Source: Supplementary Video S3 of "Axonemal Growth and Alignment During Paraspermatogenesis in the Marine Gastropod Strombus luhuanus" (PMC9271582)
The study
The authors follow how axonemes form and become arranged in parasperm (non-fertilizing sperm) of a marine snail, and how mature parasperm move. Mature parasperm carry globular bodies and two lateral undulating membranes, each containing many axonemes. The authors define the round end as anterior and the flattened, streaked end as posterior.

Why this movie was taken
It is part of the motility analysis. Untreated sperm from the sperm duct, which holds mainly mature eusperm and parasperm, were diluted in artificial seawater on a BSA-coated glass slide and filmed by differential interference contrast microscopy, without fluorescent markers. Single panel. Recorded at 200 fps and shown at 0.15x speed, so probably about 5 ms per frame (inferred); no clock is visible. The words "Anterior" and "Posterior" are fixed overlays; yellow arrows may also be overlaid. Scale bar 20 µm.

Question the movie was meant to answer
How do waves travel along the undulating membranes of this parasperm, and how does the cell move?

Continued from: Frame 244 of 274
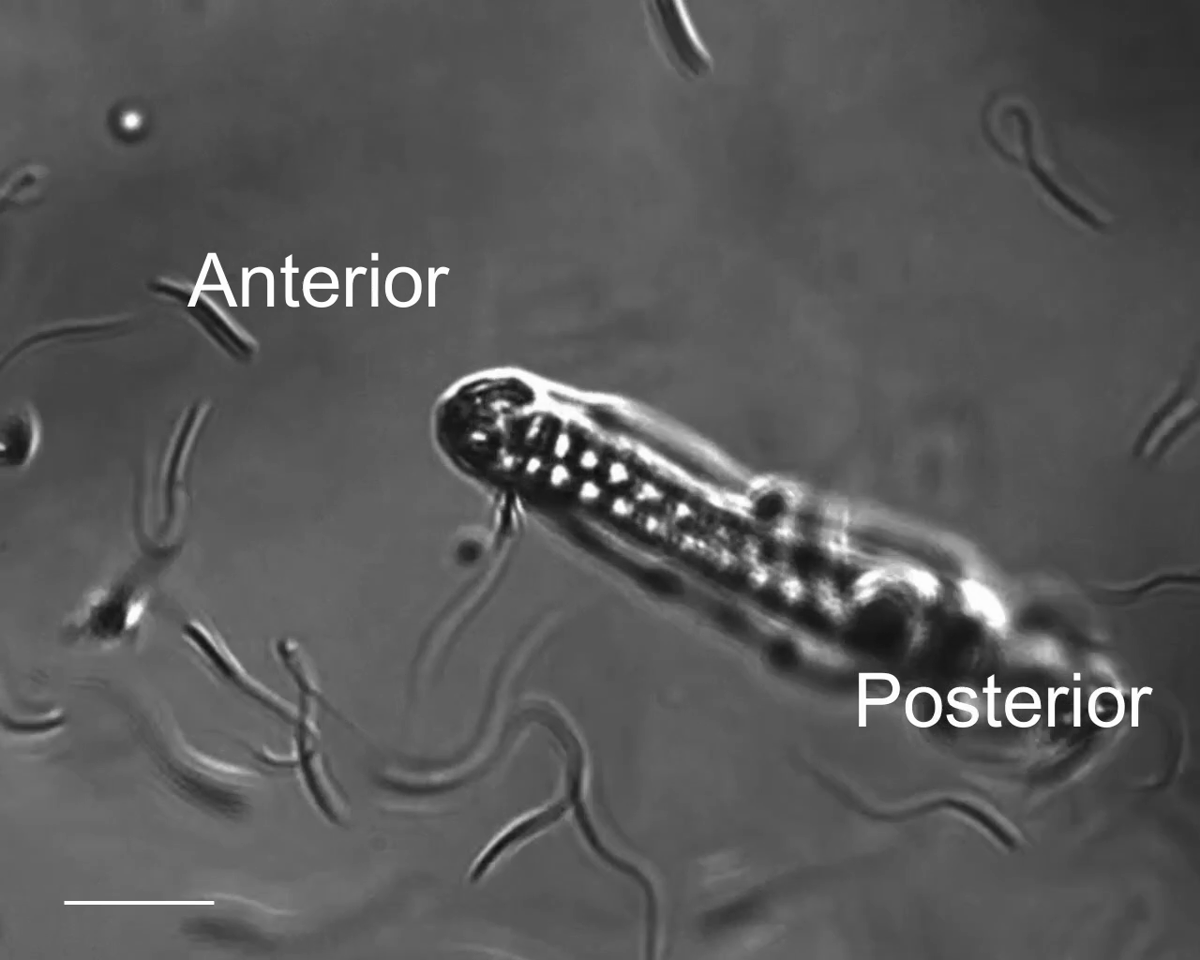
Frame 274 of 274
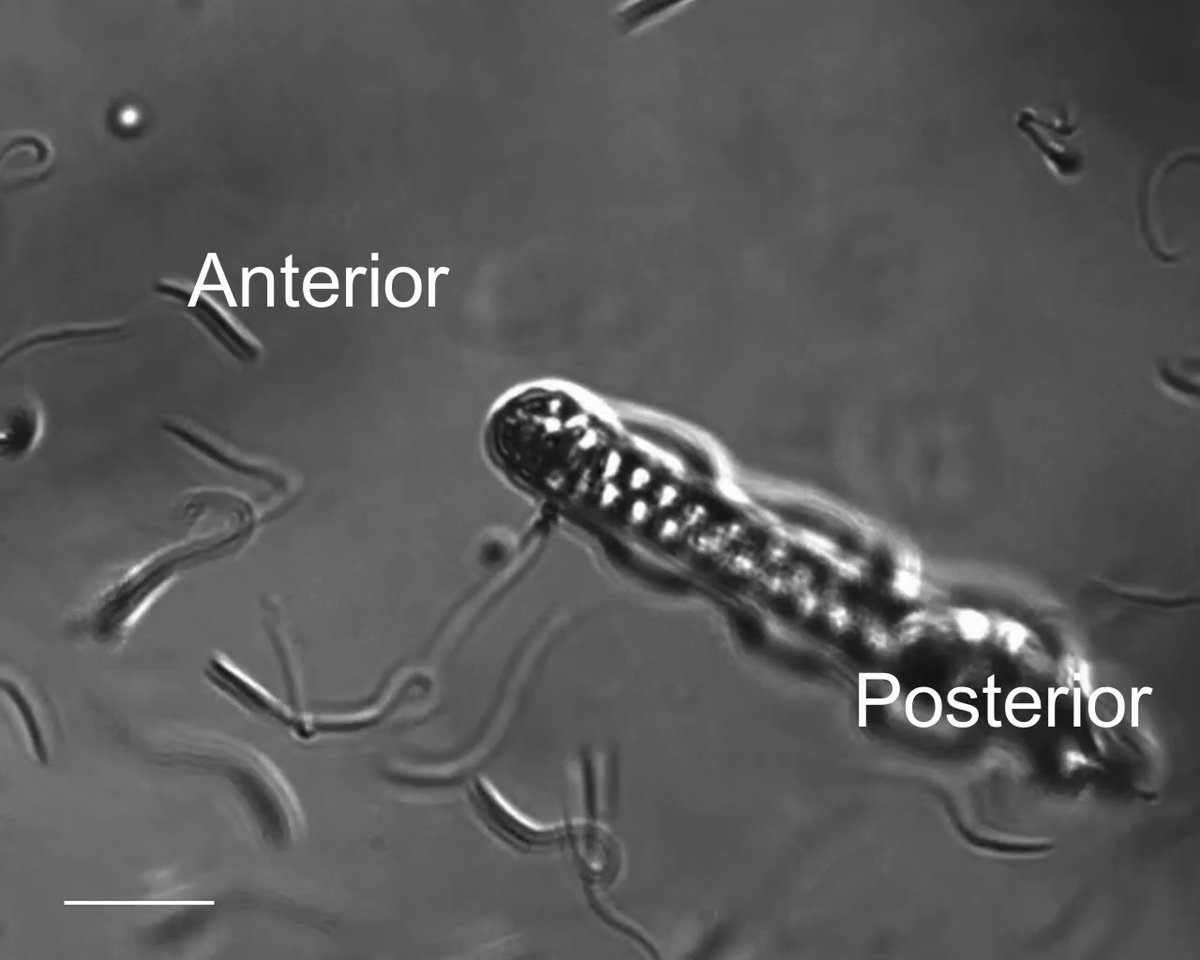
The parasperm holds its faster swimming while its slow anterior system renews itself. Over nearly three posterior beats, still near 18 Hz, its rounded end and globular bodies advance together about 6–7 µm posterior-first past nearly stationary neighbours. This 45 µm/s is net progress, since it holds over whole beats.

A new slow arch rises just behind the rounded end, about 0.5 s after the last clear one. The old foremost arch lies behind it, and the fold that marked that arch's anterior foot shifts back to become the notch between the two. The knob at the collision also moves about 4 µm backward along the body in the first 100 ms, yet fast bends still reach forward to about mid-body. Neither the beat rate nor the length of the fast-beating stretch clearly changes, so they do not explain the higher speed; reduced hold by the glass could contribute.

The strand at the anterior end straightens as its base is pulled along, supporting attachment. Overall, fast forward-running waves probably drive the cell posterior-first against slow opposing waves.

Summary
This parasperm swims with axoneme bundles in two lateral membranes, which bend as dyneins presumably slide microtubule doublets nearly in step. Times assume 5 ms per frame.

From the first 0.1 s, bends start near the posterior tip and run forward at about 18 Hz and roughly 400 µm/s, and this rhythm hardly changes to the end. Both membranes beat close to in phase. Almost from the start, anterior bends creep the other way, growing from about 0.2 s and travelling at roughly 25–60 µm/s. New ones arise about every 0.5 s, so this system cycles about tenfold more slowly. By 0.5–0.6 s the fast bends visibly press into the slow ones and end there. The meeting zone stays near mid-body, about 50–60 µm behind the rounded end, and slow bends end there too.

Relative to nearly stationary neighbours, the rounded end travels about 30 µm posterior-first over 1.4 s. Progress is weak and uneven at first, near 20 µm/s around 1 s, and about 45 µm/s from about 1.1 s on. Early drift, tilt and roll make the first values less certain. The fast posterior waves probably provide the greater thrust.

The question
The movie answers wave direction clearly: posterior waves run forward (frames 1–31), anterior waves run backward (frames 16–98), and they collide between the ends without visibly passing through each other (frames 113–118). The authors' arrows, seen at frame 74, mark the same directions.

It answers cell movement fairly clearly: the cell swims posterior-first, best shown by several body landmarks advancing together in frames 202–274.

It answers the cause only partly. Forward waves should push the cell posterior-first, as in the backward swimming known for this species (PMC13657279), but flow and forces were not measured, and early contact with the glass may have slowed it. Frequencies rest on the inferred frame interval, and one cell cannot show how typical this is.

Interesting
Two wave systems share each membrane yet meet at a nearly fixed place: slow bends keep arriving, but the fast bends lose their height near mid-body throughout. The regions may differ in dynein regulation or stiffness, or bent axonemes may block opposing waves. In this species, Ca2+ entry favours fast posterior-to-anterior waves, and parasperm later switch to slower waves in the other direction (PMC13657279), so this cell may be partway through that switch. I am confident of the meeting place to within several micrometres, but not of its cause. Local laser severing, or demembranated cells reactivated with ATP at different Ca2+ levels, could test whether each region keeps its own rhythm.

The cell roughly doubles its speed although the fast beat's rate and extent do not clearly change. It may be leaving the glass, or the slow waves may oppose it less than expected. I am fairly sure of the speed-up, less of its independence from wave shape. Filming in deeper chambers with tracer beads would separate surface drag from thrust.

A strand, probably a eusperm that had lain beside the cell, is towed from the anterior end (frames 230–274). This could be chance sticking, adhesion to globular body contents, around which eusperm are known to gather (PMC13657279), or a capacity to carry fertilizing sperm. I am fairly confident of attachment but not of function. Counting attachments in undiluted duct fluid and on uncoated or differently coated slides, with labelled eusperm, would help.

